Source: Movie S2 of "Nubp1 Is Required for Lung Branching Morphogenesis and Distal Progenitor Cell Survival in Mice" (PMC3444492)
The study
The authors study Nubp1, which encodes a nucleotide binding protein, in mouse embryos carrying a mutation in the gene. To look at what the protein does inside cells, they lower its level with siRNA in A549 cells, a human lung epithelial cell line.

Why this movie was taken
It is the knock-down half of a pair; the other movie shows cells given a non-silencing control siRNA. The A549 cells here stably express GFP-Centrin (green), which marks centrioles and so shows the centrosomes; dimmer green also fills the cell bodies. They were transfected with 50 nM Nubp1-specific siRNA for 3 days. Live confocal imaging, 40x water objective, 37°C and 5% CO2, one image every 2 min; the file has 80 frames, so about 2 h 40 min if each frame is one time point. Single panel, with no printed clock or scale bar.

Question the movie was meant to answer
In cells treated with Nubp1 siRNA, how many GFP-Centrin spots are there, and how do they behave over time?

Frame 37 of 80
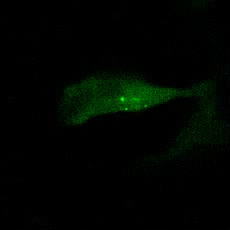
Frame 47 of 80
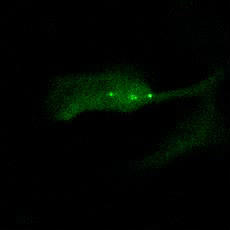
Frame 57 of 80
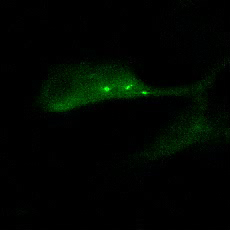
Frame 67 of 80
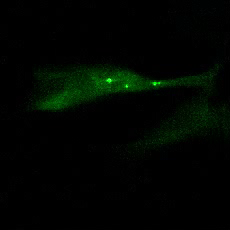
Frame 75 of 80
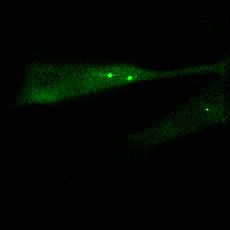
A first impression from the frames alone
More centrin-positive points than one centriole duplication provides, dispersed along the cell axis in interphase. Seen: frames 48-55 show a front focus, two middle points, a neck/tail focus and often a fainter extra point. Frame 64 shows about six, including one at the cell's lower edge and one in the tail. Known: a normally duplicated cell has four centrioles. Inference: there are extra centrin bodies that are poorly held together. Satellites or GFP-centrin aggregates could supply the faint ones, and there is one main cell with knock-down assumed.

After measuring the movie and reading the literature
Scattered centriole-marker spots after Nubp1 knock-down
In the one lung cell filmed after lowering Nubp1, usually three to five glowing centriole-marker spots lie scattered along the cell instead of in a tight pair, as the authors already reported; the movie does not prove there are more true centrioles than a normally duplicated cell has.

The test that matters most cannot be run: nothing in this movie identifies a green spot as a centriole, and there is one knock-down cell and one control cell. A cell that has duplicated its centrioles once holds four (established knowledge). The first reader saw more than four spots, scattered along the rear of the cell.

The scattering is real in 1 of 1 knock-down cell. In frames 46-70 a front focus, middle spots and a neck or tail spot recur far above noise, with a median largest separation of 43 px, roughly 13 um by the bar in Figure 6B. The control pair is tight for most of its movie but also loosens late. The spot-free front half of the knock-down cell gives no hits at 8 SD, and no frames are duplicated.

The excess is weaker. Most frames hold three or four robust spots. At 8 SD, more than four are found in 1 to 14 of 25 frames depending on the filter; at 12 SD, in 0 to 3. Frames 53-54 are the best cases. Frame 64 has five at the standard setting, not six. More than half of the linked tracks last three detections or fewer. The brightest foci could be unresolved pairs, which would raise the number, but they are saturated. The knock-down cell also has a displayed diffuse signal of 48 against 8.5 in the control, so the two cells are not matched for GFP level or display.

Two explanations remain: a normal set of centrioles that has come apart, joined by short-lived satellites or GFP-centrin clumps, which I slightly favour; or true over-duplication with scattering. Ectopic GFP-centrin has been reported to make extra foci, and splitting is normal in a minority of cultured cells. That Nubp1 loss is the cause is untested here.

The source paper already reports the finding. It states that knock-down cells have multiple centrosomes and that many GFP-centrin structures moved separately, citing this movie, and Figure 6B prints stills of this cell. It shows more microtubule foci in fixed knock-down cells and refers to earlier fibroblast work. I found no count, rescue or second centriole marker for this experiment.

What remains is a caution: the paper groups number with dispersal, and this movie demonstrates dispersal better than number. Staining for CP110 and glutamylated tubulin in many control, knock-down and rescue cells would decide. Interest is low because this is what the movie was published to show.

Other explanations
1. Up to four normal centrioles, separated, plus faint satellites or GFP-centrin aggregates: about 0.5. For: 3-4 robust spots, dim brief extras; ectopic GFP-centrin has been reported to make extra foci; this cell's displayed diffuse green is about 5.7 times the control's. Against: none seen beyond halo-like peaks in the control cell, but that cell is dimmer.
2. True centriole amplification with scattering: about 0.35. For: the paper reports multiple centrosomes and more microtubule foci in fixed knock-down cells. Against: no count or second marker; the fifth spot is setting-dependent.
3. Transient splitting in a migrating cell, unrelated to Nubp1, as the cause of dispersal: about 0.25. For: about 10% of cultured cells are split by >1.5 um and split transiently; the control pair separates late. Against: several bodies over a long time.
4. Noise or compression: below 0.05 for the 3-4 robust spots; plausible for 6-7 SD spots and for some of the finest-filter extras.
Rival 3 concerns cause and overlaps with 1 and 2, so these do not sum to one.

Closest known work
Nearest: PMC3444492 (opened), same movie and same claim. Left as new: only a count, and the separation of dispersal from excess.
Its reference 16 (Nubp1/Nubp2 in NIH 3T3; known through the source paper, not opened): abnormal centrosome duplication on knock-down, other cells.
PMC3698172 (opened, passages): CDC25B overexpression makes excess centrin 2 foci; notes GFP-centrin-induced foci. Same ambiguity, different trigger.
PMC5918241 (opened, passages): transient splitting of GFP-centrin1 centrioles in interphase; no extra foci, no Nubp1.
PMC7400789 (opened, passages): centrin foci >4 as the definition of amplification; fixed cells with pericentrin.
PMC9595518 (title and abstract only): cNap1 and centriole cohesion.

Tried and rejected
Counting at 6 SD in the whole frame: includes the neighbour cell and noise (66 inverted peaks). A single-setting count as the final answer: rejected, since the number of frames above four at 8 SD runs from 1 to 14 of 25 with filter choice. Centriole number from brightness: bright spots clip. Width fits: 1.8-6.1 px, inflated by neighbours and clipping. Control counts of 3-4 as extra foci: early ones look like halo lobes around the pair; late ones cannot be fully assigned. Duplicated frames: none. Searches on Nubp1 and centrosomes found only the source paper as directly relevant.

